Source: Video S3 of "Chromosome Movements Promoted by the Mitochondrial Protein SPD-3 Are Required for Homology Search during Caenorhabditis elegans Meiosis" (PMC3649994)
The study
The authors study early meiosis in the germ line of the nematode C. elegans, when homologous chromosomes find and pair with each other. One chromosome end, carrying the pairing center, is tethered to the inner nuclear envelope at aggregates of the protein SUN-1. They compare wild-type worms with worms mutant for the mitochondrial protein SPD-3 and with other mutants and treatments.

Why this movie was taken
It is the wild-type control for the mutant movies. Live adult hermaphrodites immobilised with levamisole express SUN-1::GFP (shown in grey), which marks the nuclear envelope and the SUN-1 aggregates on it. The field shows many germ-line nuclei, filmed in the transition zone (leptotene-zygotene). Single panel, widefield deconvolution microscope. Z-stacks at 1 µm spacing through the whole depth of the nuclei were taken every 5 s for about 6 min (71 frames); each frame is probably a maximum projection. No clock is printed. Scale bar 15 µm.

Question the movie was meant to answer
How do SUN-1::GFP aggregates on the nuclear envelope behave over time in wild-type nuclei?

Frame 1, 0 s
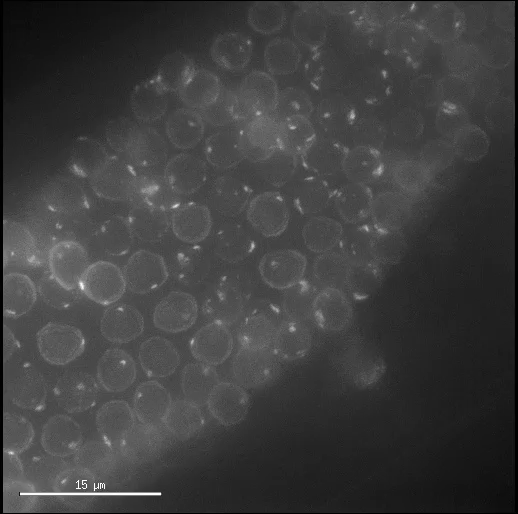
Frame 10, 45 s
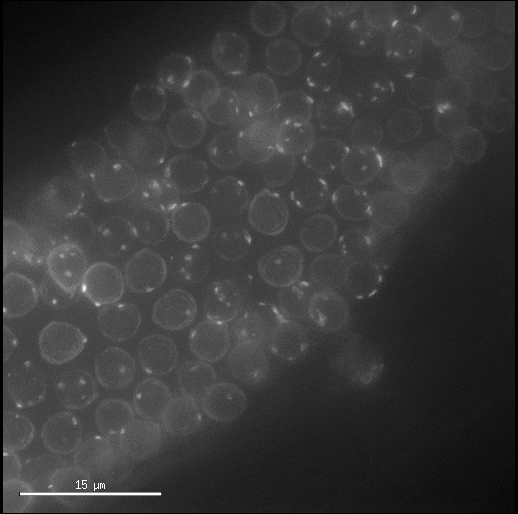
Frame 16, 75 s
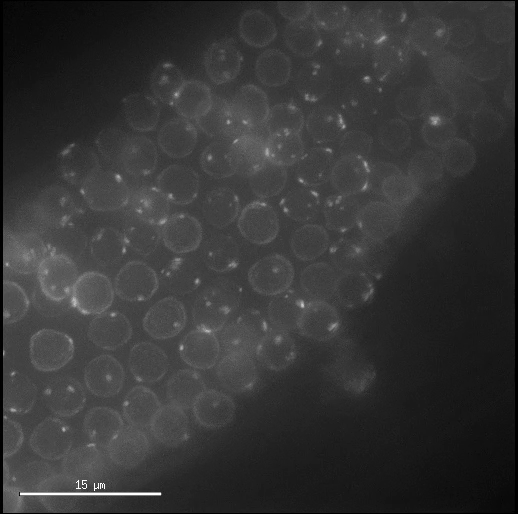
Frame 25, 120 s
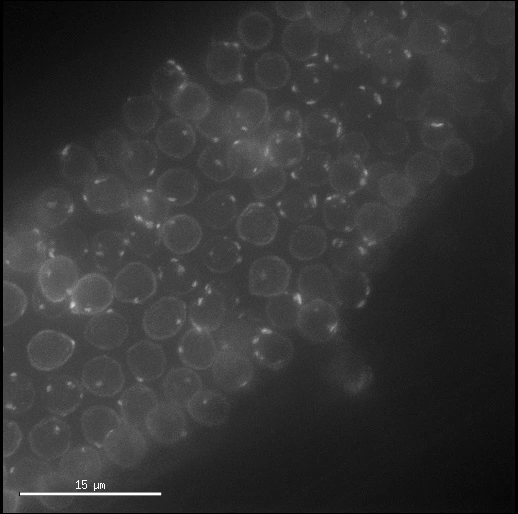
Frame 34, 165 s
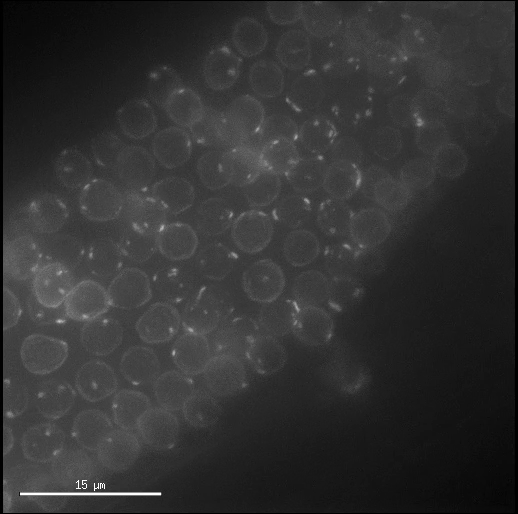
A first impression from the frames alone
Bright SUN-1 groups repeatedly occupy junctions between nuclei. Frames: the brightest and longest-lived groups often lie where two or more nuclei face each other, and some look star- or X-shaped, as if patches on different nuclei point toward one place. Inference: pulling may be directed by something in the shared cytoplasm or partition membrane, such as a local source or anchor of microtubules, so attachment sites of different nuclei could be drawn to a common point. Neighbours would then not be independent samples when patch motion is compared between genotypes. Simple overlap in projection would also make junctions brighter.

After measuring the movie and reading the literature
Bright nuclear-border patches are no commoner than chance
In flattened movies of crowded worm germ-line nuclei, bright SUN-1 patches lie where two nuclei seem to touch no more often than if each nucleus were spun at random (6 of 6 movies), although whether the patches truly face each other in depth could not be tested.

In early meiosis, worm chromosome ends are pulled along the nuclear envelope at SUN-1 patches. The first reader saw bright groups where nuclei meet and proposed a shared source of force. First, what cannot be tested: these are projections without membrane or microtubule markers, so true facing in depth stays open.

All four named sites exist, but two of four fail on inspection. The patch between the bright pair slides along one nucleus off the contact. At the far margin, two bars look like patches on two nuclei, then almost the whole mass moves round the upper nucleus. The other two lie where outlines overlap in projection.

Against chance, I spun each nucleus's spots at random, merging close ones. In the wild type, 170 of 586 spots in seven fresh frames lay near a second rim, 29.0% against 30.8% by chance; among the brightest seventh, 27.7% against 33.6%. Planting 15% at contacts gave 35.6% and 44.6%. Across S3-S8, 0 of 6 movies showed a junction excess, although the planted margin was small in S4-S7.

Some results go the other way. S4, a reduced-mobility mutant, had more facing pairs than chance (0.121 against 0.100, 6 of 7 frames). S7 looked slightly high in one frame set, not in the next. S3 fell slightly below chance. Tracks were somewhat longer at junctions in S5, S7 and S8, though equal in S3, S4 and S6.

Facing spots moved together more than distant ones in 5 of 6 movies (0.14-0.21 against 0.01-0.08); S3 was unclear (0.07, interval -0.04 to 0.17). Nearby spots on one nucleus did so similarly or more (0.13-0.29). The effect persisted after dynein knockdown and in sun-1(jf18), so it does not point to dynein pulling. Local tissue shift or misassigned spots are likelier but were not isolated. Neighbouring nuclei therefore should not be assumed independent in motion comparisons, for this ordinary reason.

The source paper treats patches within single nuclei; I found no neighbour analysis in the text passages read, in Figures 4, 6, 7 and S4, or in Text S1. The nearest paper opened, PMC4608005, places gamma-tubulin and NOCA-1 on compartment surfaces. That makes a membrane source possible but does not predict one common point.

Conclusion: projection of crowded nuclei is enough to explain the bright junctions (about 85%). Facing of fewer than roughly 10-15% of patches, or along the optical axis, needs the original stacks.

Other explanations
1. Shared pulling source at partitions (about 5%). For: gamma-tubulin and NOCA-1 are on compartment surfaces (PMC4608005). Facing spots co-move more than far pairs in 5 of 6 movies: S4 0.21 vs 0.08, S5 0.19 vs 0.01, S6 0.15 vs 0.04, S7 0.15 vs 0.01, S8 0.14 vs 0.03 (S3 0.07 [-0.04, 0.17] vs 0.03). Against: nearby spots on one nucleus co-move similarly or more (S3 0.17, S4 0.29, S5 0.21, S6 0.13, S7 0.17, S8 0.19), and the effect is as strong after dynein knockdown (S7) and in nearly immobile sun-1(jf18) (S5). Local tissue shift, nuclear motion or misassigned spots is likelier, though none was isolated.
2. Patches avoid neighbours (about 3%). For: unmerged facing deficit in 6 of 6 movies; S3 remains low after merging. Against: gone in the other five after merging.
3. Facing along the optical axis, or in few nuclei (about 7%). For: S4 facing excess. Untestable here.
4. Drift (about 9 px total) or bleaching: cannot create junction groups; focus blur affects site (b).

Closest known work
Nearest opened: PMC4608005 (passages). Same: gamma-tubulin and NOCA-1 on germ-line compartment surfaces organise microtubules that position nuclei, the proposed kind of source. Differs: no SUN-1 patches or cross-border alignment in the passages read.
PMC2991264 (passages opened). Same: SUN-1::GFP movement, same plotting method. Differs: passages returned are within nuclei.
PMC10337908 (passages opened): dynein polarises SUN-1/ZYG-12 on single later oocyte nuclei after lamin loss.
PMC3649994 (source, opened): no neighbour analysis found.
PMC11252379 (abstract in search only): uncoordinated meiotic centromere movement in Arabidopsis; not neighbouring nuclei.
What is left as new: nothing positive; only a negative count of junction preference.

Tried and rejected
First rotation test: no junction excess, weak planted signal per frame. Second test: deficits in 6 of 6 movies, mostly removed by merging close spots in the null, so taken as a detection-limit effect; group brightness in S3 1.614 vs 1.653 null; in S8 it was 2.987 vs 2.924 and the planted control did not raise it, so uninformative there. A check gave no output; rerun as a check. A check crashed on S4; S4, S5 and S8 motion were rerun in a check. My earlier statement that neighbours show no special co-movement was too strong and is withdrawn.

